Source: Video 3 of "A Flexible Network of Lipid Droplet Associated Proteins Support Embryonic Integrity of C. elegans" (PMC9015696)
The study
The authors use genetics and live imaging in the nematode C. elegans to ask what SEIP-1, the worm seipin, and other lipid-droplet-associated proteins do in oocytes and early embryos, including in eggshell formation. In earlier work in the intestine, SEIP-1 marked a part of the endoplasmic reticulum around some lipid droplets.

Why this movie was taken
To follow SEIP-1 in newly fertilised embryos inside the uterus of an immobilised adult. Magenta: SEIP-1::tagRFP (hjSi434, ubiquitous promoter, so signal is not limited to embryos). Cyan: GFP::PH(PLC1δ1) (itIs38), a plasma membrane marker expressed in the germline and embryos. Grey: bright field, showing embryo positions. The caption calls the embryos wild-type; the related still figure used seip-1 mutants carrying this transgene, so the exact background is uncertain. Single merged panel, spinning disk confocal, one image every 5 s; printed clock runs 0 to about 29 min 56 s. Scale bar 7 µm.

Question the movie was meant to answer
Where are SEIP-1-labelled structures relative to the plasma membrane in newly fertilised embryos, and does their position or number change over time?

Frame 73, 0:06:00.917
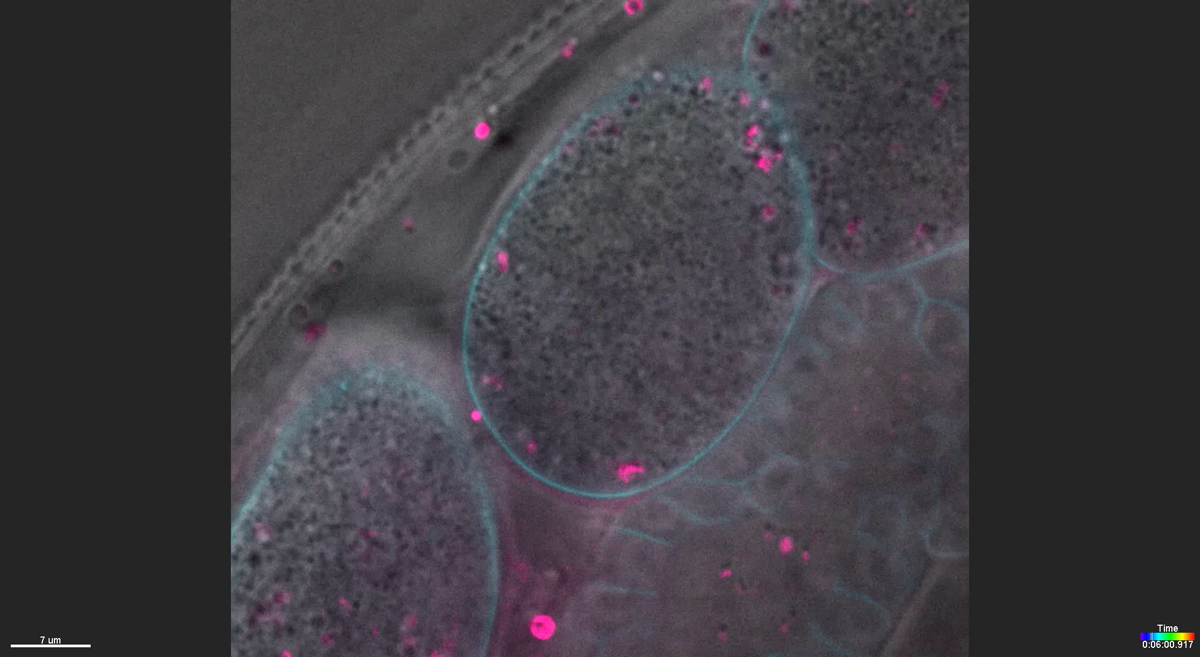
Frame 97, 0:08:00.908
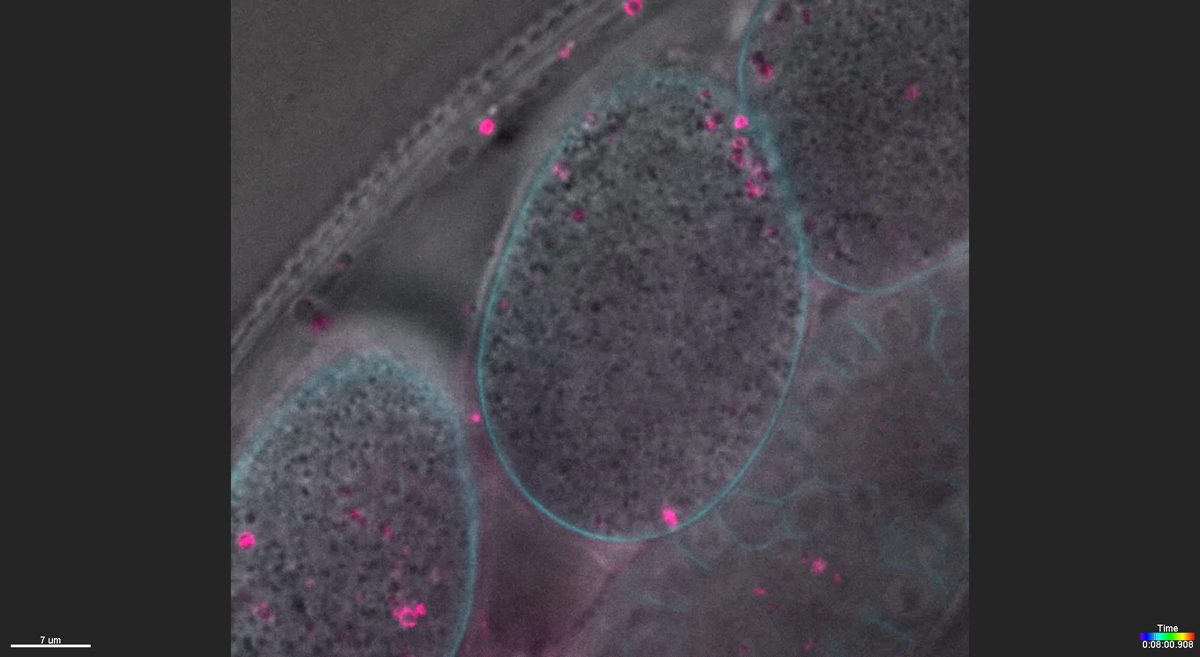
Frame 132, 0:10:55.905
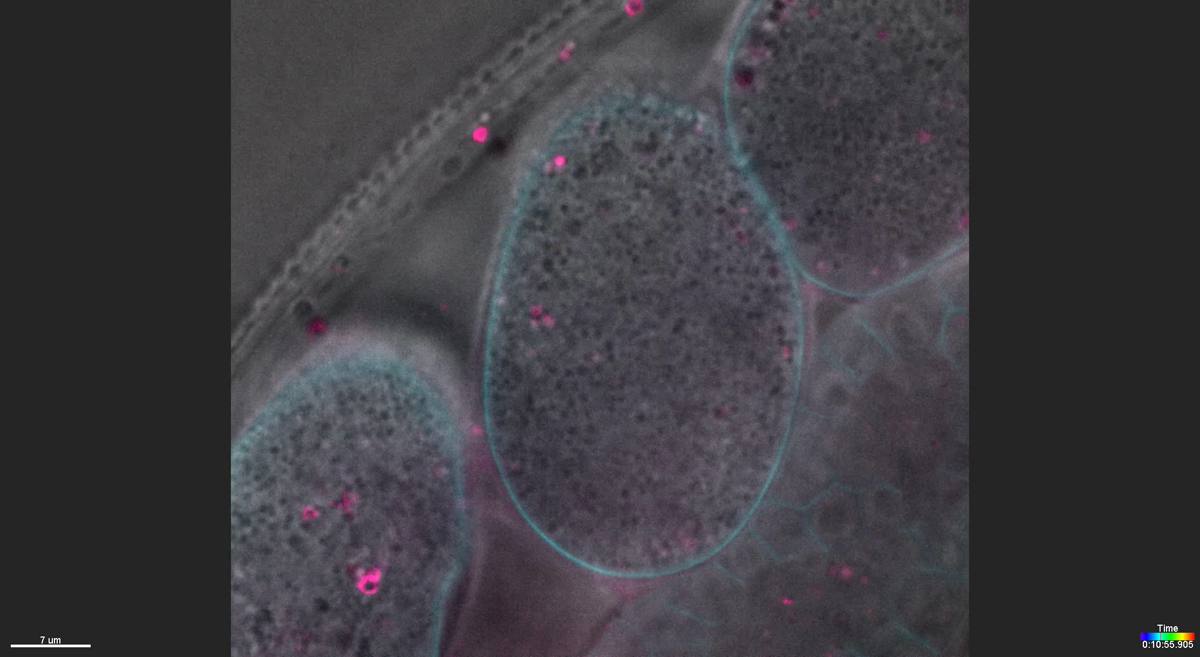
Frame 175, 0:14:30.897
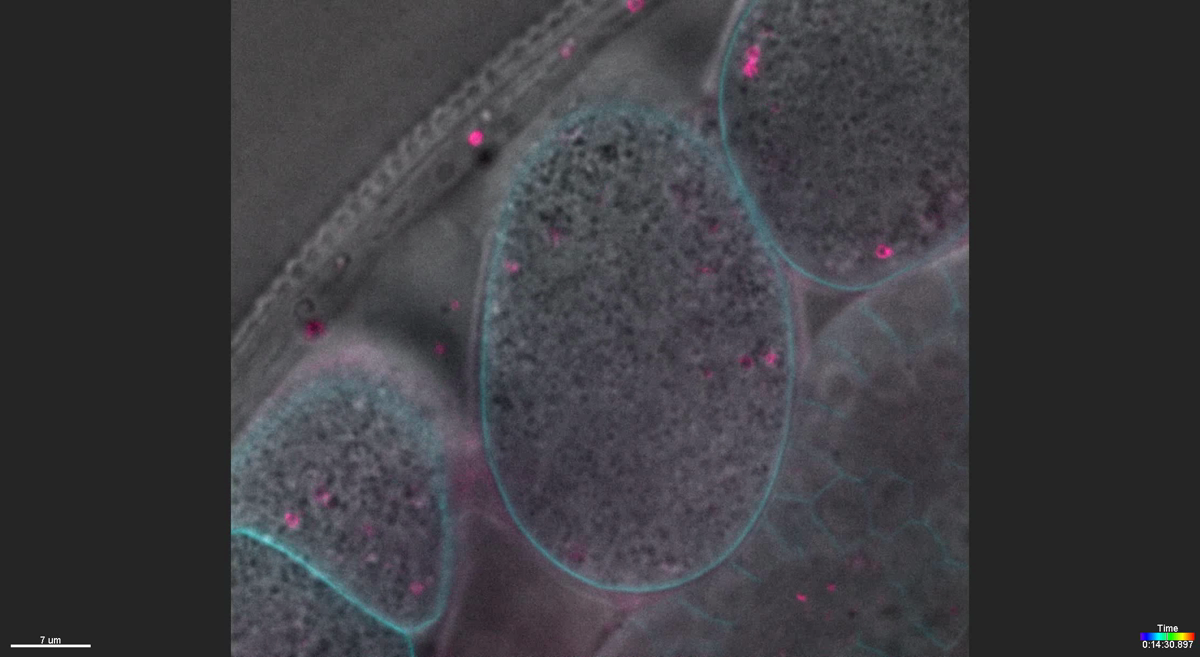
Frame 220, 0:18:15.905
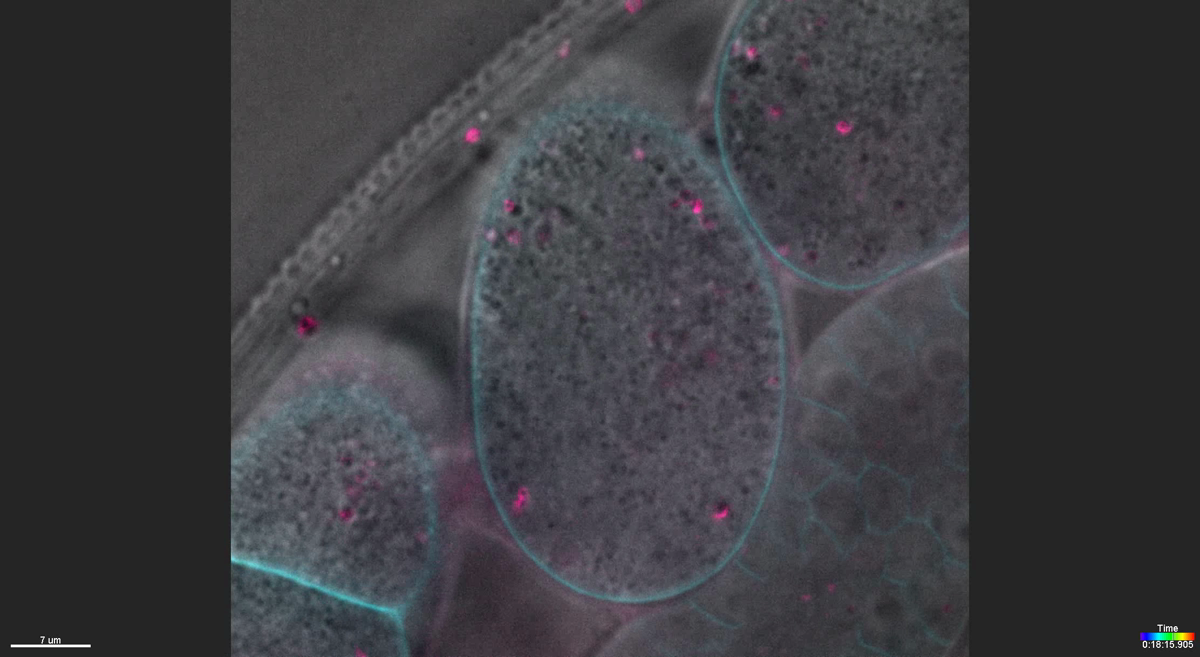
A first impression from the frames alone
SEIP-1 compartments change from a cortical shell to an interior population around pronuclear migration. The section shows nearly nine in ten detected compartments within 3 µm of the GFP::PH membrane at 6:00-8:00, about six in ten near 19:00, one in five after 20:00 and one in eight at the end. That rim is about a third of the section's area, so the compartments pass from enriched to depleted near the surface while the section keeps a similar width. Inference: a meiotic-stage cortical arrangement, possibly relevant to eggshell building, is dissolved by polarising flow. A caution is that the sharpest fall follows the 19:50 jolt, so a turn of the egg could exaggerate it.

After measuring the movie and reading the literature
Seipin-coated fat droplets leave the egg's edge
In one worm egg, seipin-marked fat droplets first sit just under the surface and are later mostly deep inside, around the time the cell's contents stream and two clear round areas meet, a surface-then-interior difference that the source paper already measured by comparing embryos.

Newly fertilised worm eggs build a lipid-rich barrier in their shell. The source paper argues that lipid droplets caged by seipin (SEIP-1) supply it from just under the surface. The first reader noticed these cages passing from a surface shell to the interior of one embryo.

Three limits come first. One embryo in one plane shows the change; the other two movies lack the label. Nothing here marks old versus new cages, or stops the flow. And the egg turns by about 18 degrees while the rim first thins, so part of that early loss may be movement.

The observation holds. With the membrane traced in each frame, 86% of detected cages lie within 3 µm of it at about 6-8 minutes and 10-18% from 21 minutes on, while that rim stays a third of the section and the width does not change. All five thresholds agree. The 19:50 jolt is not the cause: texture correlation across it is ordinary, the same cages are seen on both sides, and the outline's angle is steady from 15 minutes. An older neighbour is already interior at 5-10 minutes; the younger one is only weakly cortical and does not repeat the change.

The mechanism is partly supported. At about 18-24 minutes the granules circulate, one way in the centre and the other along the sides, the known polarising flow, shortly before two clear round areas meet. Cages move with it: 18 of 20 deep tracks one way, 18 of 25 shallow tracks the other. But rim counts fall before this flow is measurable, at all five thresholds, and only 3 of 63 later tracks cross from rim to interior, while 31 first appear deeper than 6 µm. So flow probably helps bring in the late interior cages, but is not shown to dissolve the cortical shell. A clean two-step course is not secure either: at the lowest threshold the interior begins to fill early, and the rim partly recovers before the flow peaks. Exclusion from a central yolk ball is a fair rival, since Figure S3H shows yolk in the middle and SEIP-1 rings at the edge of a +1 embryo.

The main result is in the source paper, which cites this movie and plots cage-to-membrane distances of about 2, 1 and 3.8 µm in oocyte, newest and next embryo, and loss of old SEIP-1 after fertilisation. What remains is the order of events inside one embryo, a modest lead that z-stacks with photoconverted SEIP-1 could test.

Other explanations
1. Turn or refocus of the egg. For: the outline turns by about 18 degrees in the plane exactly during the early rim loss, and half of late tracks (31 of 63) first appear deep, as out-of-plane entry would give. Against: width and greatest depth constant, angle steady from frame 181, before the large interior rise, jolt ordinary, older neighbour interior throughout. A roll about the long axis without change of width cannot be excluded. About 0.2 for the whole change, 0.4 for much of the early loss.
2. Turnover: cortical cages consumed, interior ones new or from elsewhere. For: photoconversion shows less old SEIP-1 in +1 embryos; detections dip then rise at the middle and higher thresholds. Against: at the lowest threshold the dip nearly vanishes, so dimming or defocus could mimic it. About 0.35, compatible with the main explanation.
3. Passive exclusion from the yolk ball packed by kinesin-1 in meiosis. For: packing and re-dispersal are described; Figure S3H shows a +1 embryo with yolk central and SEIP-1 rings at its edge. Against: no granule-free rim in this movie, though bright field does not identify yolk. About 0.25.
4. Threshold or bleaching. Against: 5 of 5 thresholds, late cages bright. Below 0.05.

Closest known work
PMC9015696 (source, opened) is nearest: the same cortical-to-interior difference, same marker, over many animals. Left as new: the course inside one embryo and its order relative to flow, n = 1.
PMC4966953 (opened): same centre-versus-cortex streaming in the one-cell embryo, seen with yolk, up to about 0.1 µm/s; no seipin.
PMC13692239 (opened): kinesin-1 packs yolk and mitochondria centrally at ovulation, yolk re-disperses after meiosis; no SEIP-1 in passages read.
PMC11051982 and PMC11749705 (opened, passages): seip-1 eggshell and droplet-size phenotypes; no cortical time course in those passages.

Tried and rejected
Rejected: threshold or bleaching as cause; the 19:50 jolt as a plane jump.
Came out against my own reading: the two-step course is less clean at low threshold and the rim count partly recovers at 18-20 min; the egg turns during the early loss; the younger neighbour is only weakly cortical and does not repeat the change; 7 of 25 shallow and 2 of 20 deep tracks go against the flow; a few early rim tracks do go inward, 2-4 of 12-17; some cages lie at the edge of +2 and +3 embryos in Figure S3.
Inconclusive: a granule-free meiotic rim. Videos 1 and 2 lack the label. One script gave no output and was redone.

